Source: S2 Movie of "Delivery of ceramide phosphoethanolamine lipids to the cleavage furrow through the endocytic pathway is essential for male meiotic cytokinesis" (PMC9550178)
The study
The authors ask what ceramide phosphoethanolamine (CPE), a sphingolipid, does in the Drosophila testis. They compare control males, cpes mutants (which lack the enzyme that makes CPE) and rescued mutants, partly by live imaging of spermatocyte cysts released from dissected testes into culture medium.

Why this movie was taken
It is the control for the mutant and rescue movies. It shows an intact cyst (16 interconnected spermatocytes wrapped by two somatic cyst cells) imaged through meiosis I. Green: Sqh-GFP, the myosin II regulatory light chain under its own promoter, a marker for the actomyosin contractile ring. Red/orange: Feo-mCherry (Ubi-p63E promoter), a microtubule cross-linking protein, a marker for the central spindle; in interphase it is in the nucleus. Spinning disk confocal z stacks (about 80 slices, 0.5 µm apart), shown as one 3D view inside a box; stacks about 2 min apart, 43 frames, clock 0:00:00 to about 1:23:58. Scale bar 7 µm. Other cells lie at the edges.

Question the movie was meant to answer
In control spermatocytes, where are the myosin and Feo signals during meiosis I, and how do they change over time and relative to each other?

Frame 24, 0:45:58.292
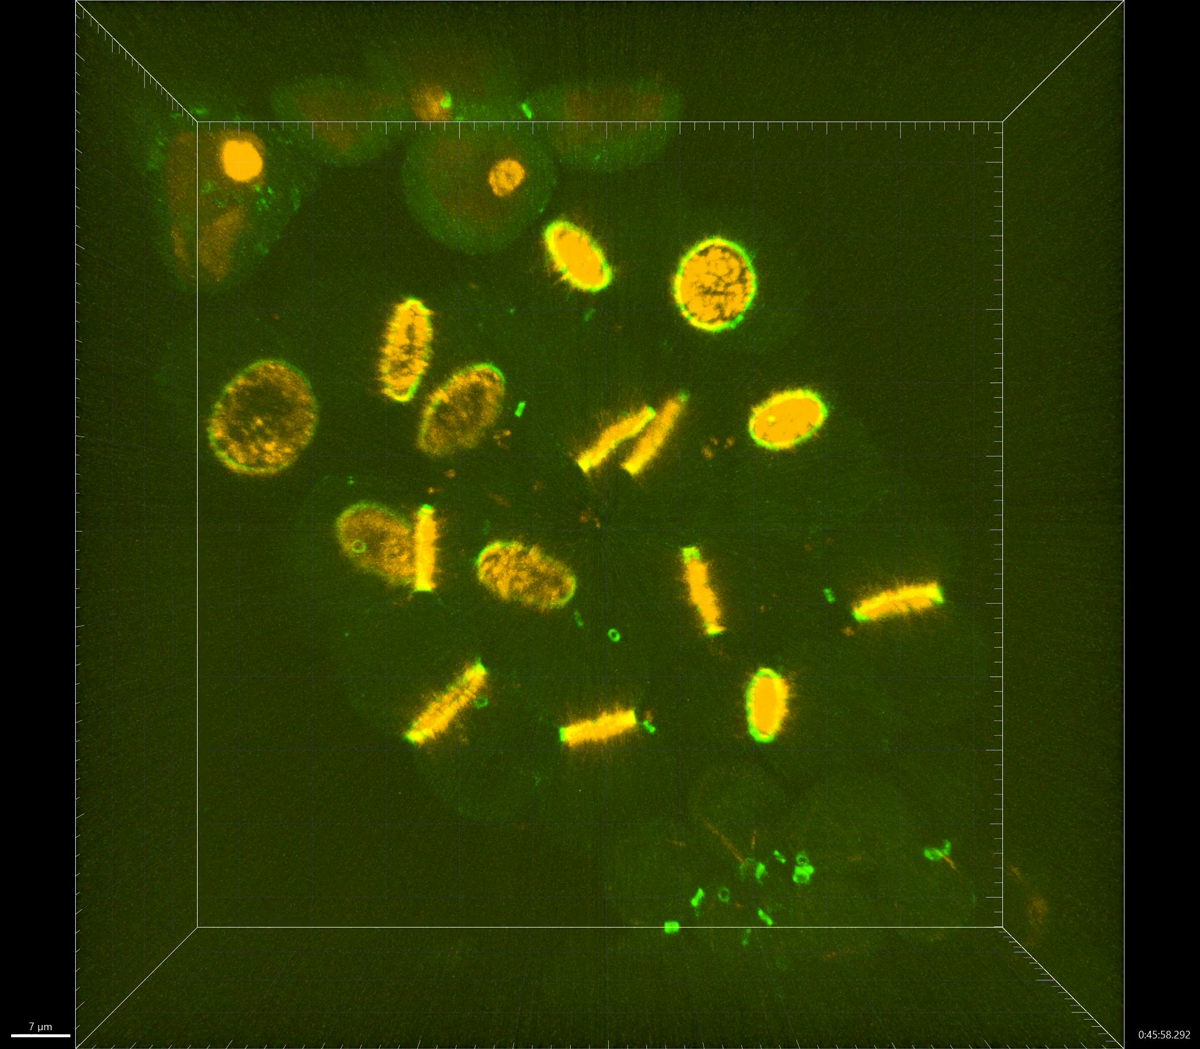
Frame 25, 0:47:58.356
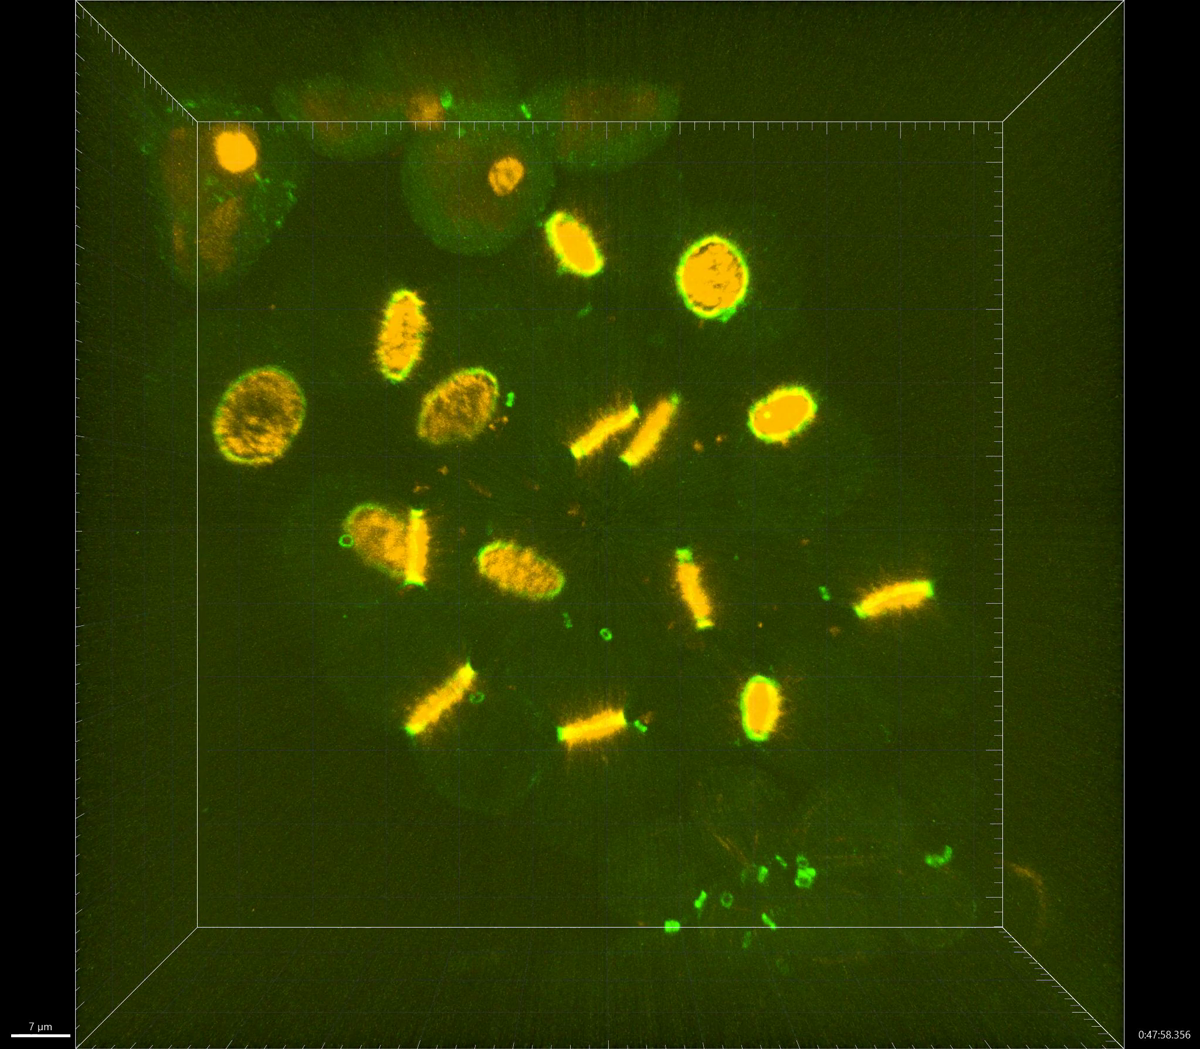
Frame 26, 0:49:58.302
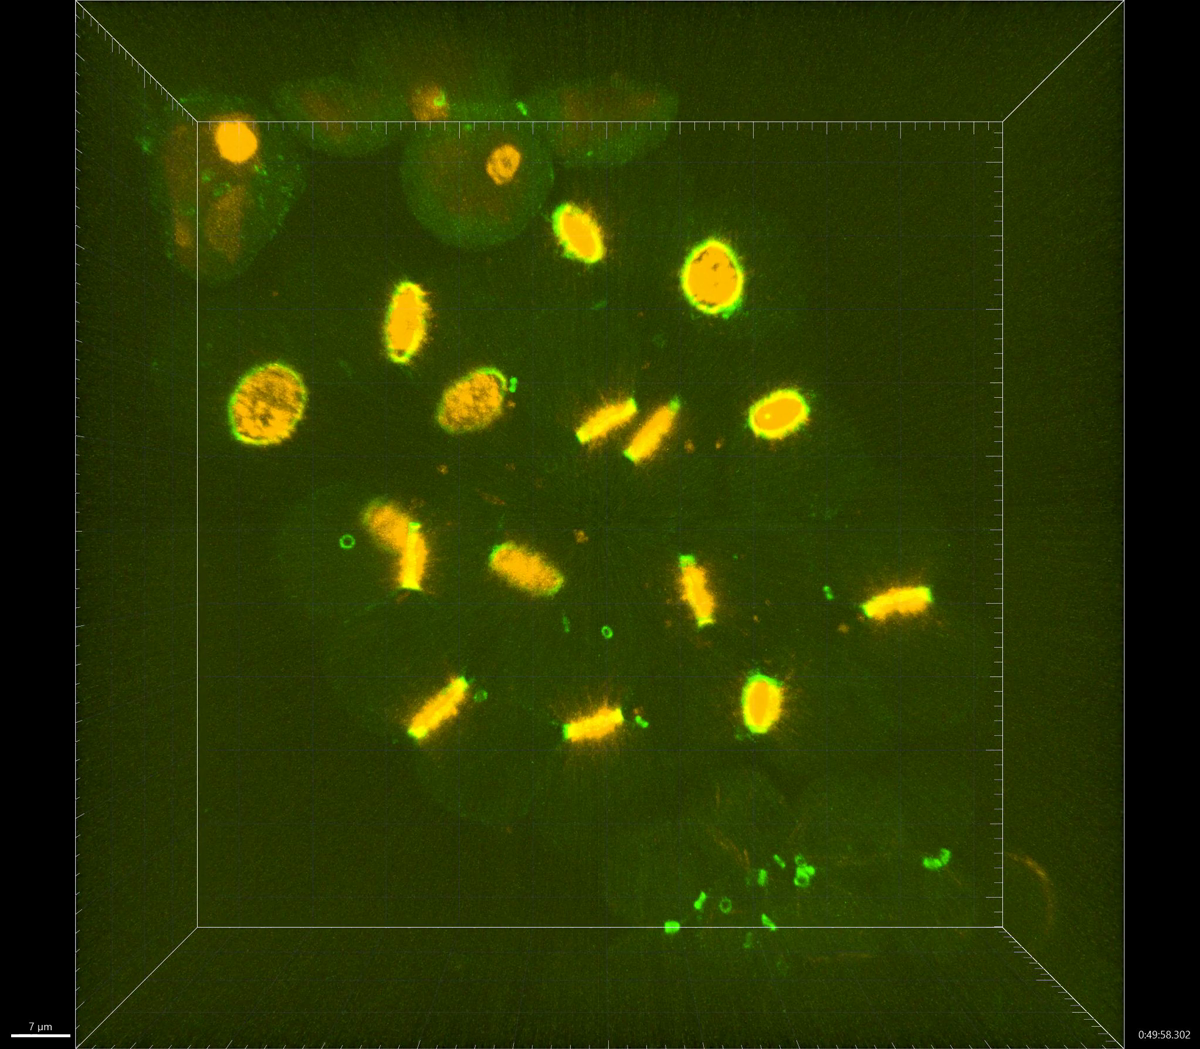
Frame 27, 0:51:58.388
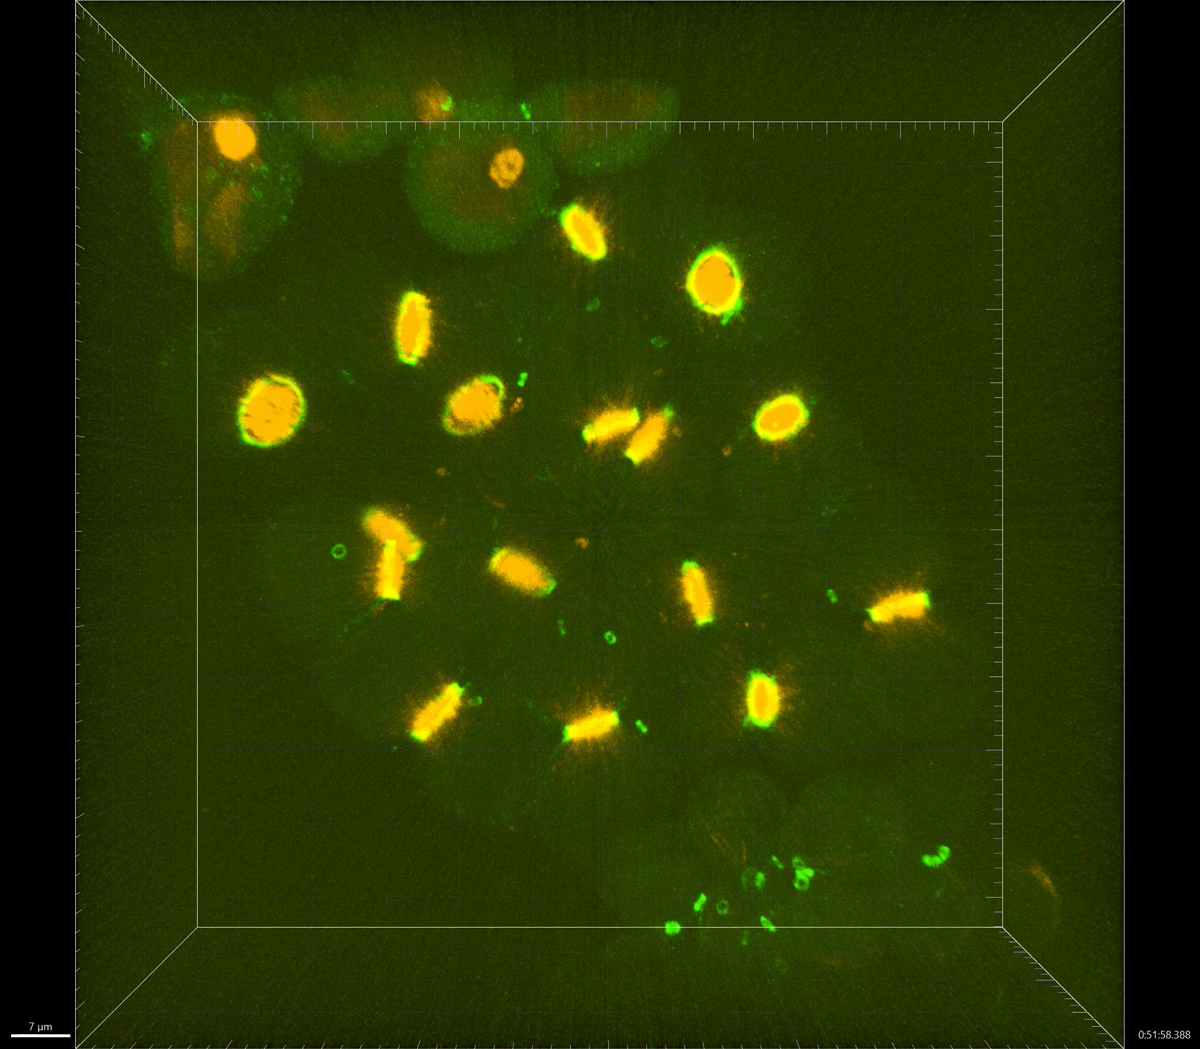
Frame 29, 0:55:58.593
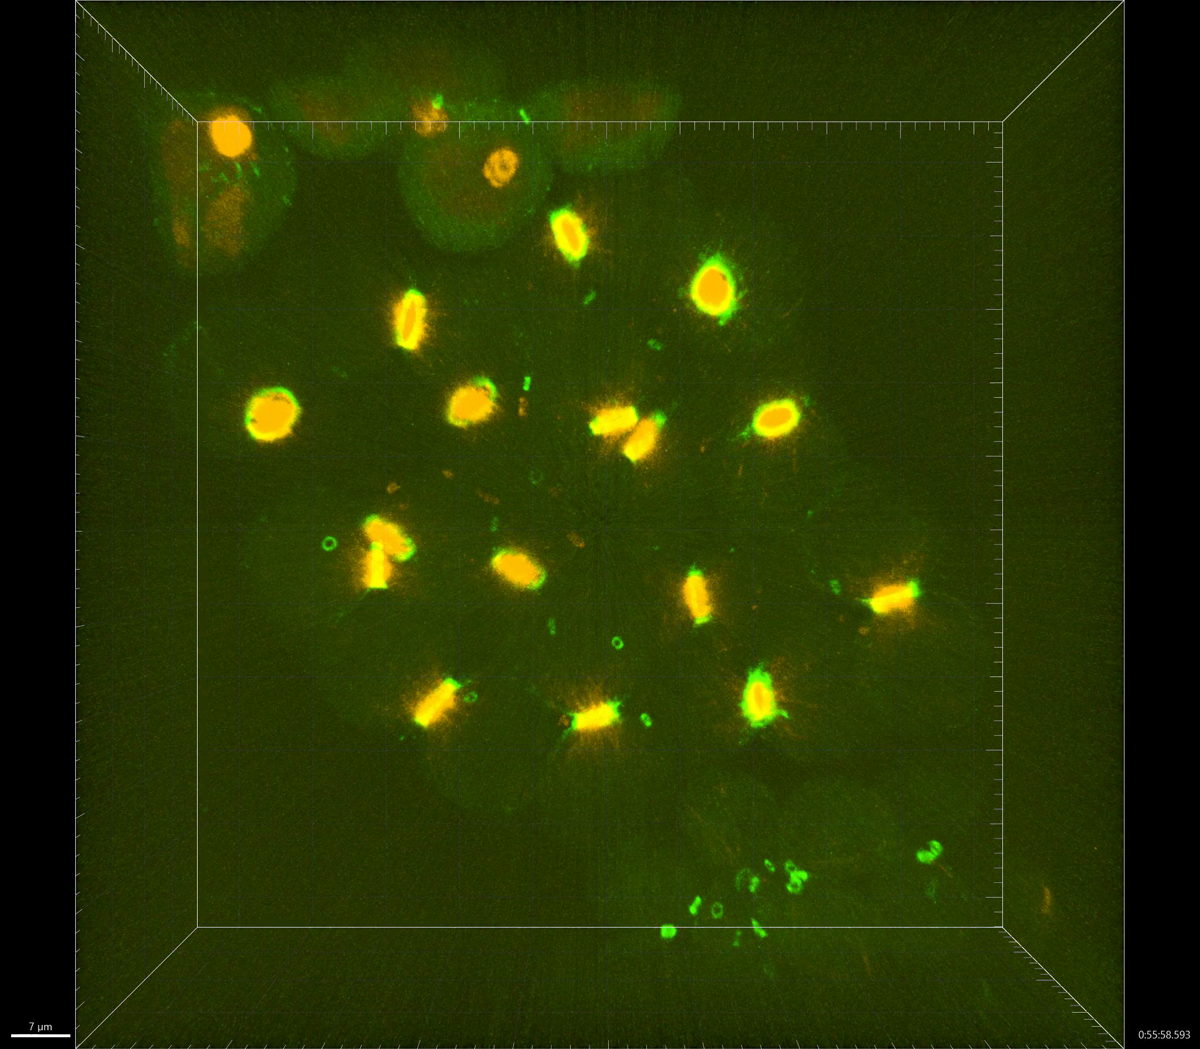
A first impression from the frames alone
A transient, one-sided gap between myosin ring and Feo opens on the side next to an old ring canal. Seen: a myosin II crescent stands clear of the Feo mass at one end of this ring, clearest in frames 25-28, and is drawn back against Feo by about frame 31. An old canal lies just beyond that end throughout. The opposite end shows no comparable gap. Inference: the stabilised canal, or the sister cell attached through it, may locally hold the cortex so that the central spindle compacts away from the furrow on that side. A brief separation that heals in a control could be a mild form of the ring and spindle uncoupling seen in the mutants. One clear case does not separate this from ring tilt or chance.

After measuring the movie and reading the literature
Myosin rim briefly separates from inner spindle bundle
In one dividing fly sperm-precursor cell the contractile ring, with some spindle marker still on it, lies about a micrometre outside the bright inner spindle at one end for several minutes and then more weakly at the other end, and the few comparable rings do not establish that the nearby old intercellular bridge is the cause.

When a Drosophila spermatocyte divides, a myosin ring closes around a disc of overlapping microtubules marked by Feo. The first reader saw, in one cell, a myosin crescent standing clear of Feo beside an old ring canal, and suggested that the canal holds the cortex. Cause cannot be tested here: the movie is a rendered projection, so depth and canal ownership are unknown.

The crescent is real in this one cell. The myosin peak sits outside a dark slit, roughly 10 px or 1.1 um from inner Feo in frames 25 and 27. It nearly closes by frame 31. It is present before the Feo display saturates.

Three details change. First, the crescent carries Feo: 84-130 after unmixing in frames 24-27, with a matching red rim, while canals show little red. The slit separates an outer Feo-plus-myosin rim from inner Feo. Second, it is not one-sided: the opposite end has a weaker slit, plain in frames 27-28, when the largest sector gap points away from the canal. Third, the arc is visible from about frames 21-22.

The canal idea is not established, nor excluded. The gap is larger on the canal side in 3 of 4 open rings, including the target (4.7 against 3.3 px), and smaller in the fourth; the mean projection toward the canal is 0.15, SD 0.23. In 3 of 3 side-on rings, canal-side gaps exceed the other end by at most 1 px, with an insensitive measure. A Feo-poor notch beside a touching canal in the top-right ring favours the idea in frames 22-24, but the left ring has slits with no canal near.

The best explanation, about 65%, is ordinary: peripheral and interior microtubules merge as the furrow advances, a little later at some places. Slits between rim and inner Feo were seen by eye in 3 of 8 open control rings, and rim Feo apart from interior Feo in at least one ring each in S5 and S4. That rim Feo marks peripheral microtubules is inferred.

The paper says ring and spindle constrict together in controls and disengage in mutants; its mutant cross-section shows rim Feo spots plus a retracted core. Mutant detachment goes with failed ingression. Here the ring completes, so mild mutant uncoupling is not supported, though mutant gaps were not measured. What remains new is one local slit in one control ring. Interest is low.

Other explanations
1. Old canal or sister cell holds the cortex. About 12%. Needed tests not run: reslicing, assigning canals to cells, ablation. No causal evidence either way.
For: the mean gap is larger on the canal side than opposite in 3 of 4 open rings with a canal nearby: target 4.7/3.3, 'mid' 3.6/1.4, top-right 4.4/3.6 px. 'Mid' points toward its canal (mean cosine 0.87). In the top-right ring a Feo-poor notch sits at the touching canal by eye in frames 19-22; measured, that sector is lowest in frames 22-24 (frame 22: 43, elsewhere 106-159), but not in 19-21 or 25.
Against: the 'top' ring reverses (1.5/2.5 px, cosine -0.30); target cosine is only 0.27 and top-right 0.13; the target's gap is on the opposite side in frames 27-28. Mean vector projection 0.15, SD 0.23, n=4: no bias shown, but none excluded. In 3 of 3 side-on rings with a canal at one end, the canal-side gap exceeds the other by at most 1 px (2 rings, some frames); the measure is insensitive, since projection hides slits. The one side-on ring without an assigned canal reached 7 px at one end.

2. Ring tilt or projection. About 12%. For: the ring is oval and its axis rotates. Against: tilt shortens the minor axis, whereas the slit is at major-axis ends. Not excluded without z slices.

3. Display saturation. About 5%. Against: present in frames 24-26; it exaggerates later frames.

4. Mild cpes uncoupling. About 3%. Against: mutant detachment comes with failed ingression and loss of inner Feo; here the ring completes. Gap sizes were not measured in the mutant.

Other or unknown: about 3%.

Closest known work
Nearest opened: PMC4029619 (passages by keyword). Same: Drosophila spermatocytes; peripheral microtubules touch the equatorial cortex, and the furrow then compresses peripheral and interior bundles into one central spindle. Differs: other markers, no description found of a slit around the rim or of canals.
PMC8870657 (opened by keyword; review): summarises Inoue et al. on the peripheral and interior populations coalescing. The Inoue paper itself was not opened.
PMC9550178 (source, opened): ring-spindle disengagement in the mutant.
PMC3841192 (abstract only): gap between contractile ring and central spindle bundle in rat cells.
PMC4949487 (abstract only): attachment makes furrowing uneven in HeLa cells.
Left as new: only the local, off-centre slit with Feo on both sides in one control ring. Its match to the two known populations is inferred.

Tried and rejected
Segmentation with hole filling captured the box frame (discarded). Canal detection in a check picked up ring-edge GFP; repeated with an isolation filter, which misses canals touching Feo, so some directions for the target (26), 'mid' (23) and top-right ring (fixed at -52 deg) were set by eye or from a check. The left ring's 21.6 px in frame 31 looks like a method error. Frame 26's second GFP peak at +43 px on the long axis is the canal. BR output was truncated. Top-right ring outlines in frames 19-21 are unsteady, so its angular Feo values there are weak evidence. S3, S4 and S5 were viewed, not measured. No significance claim for 4 rings.

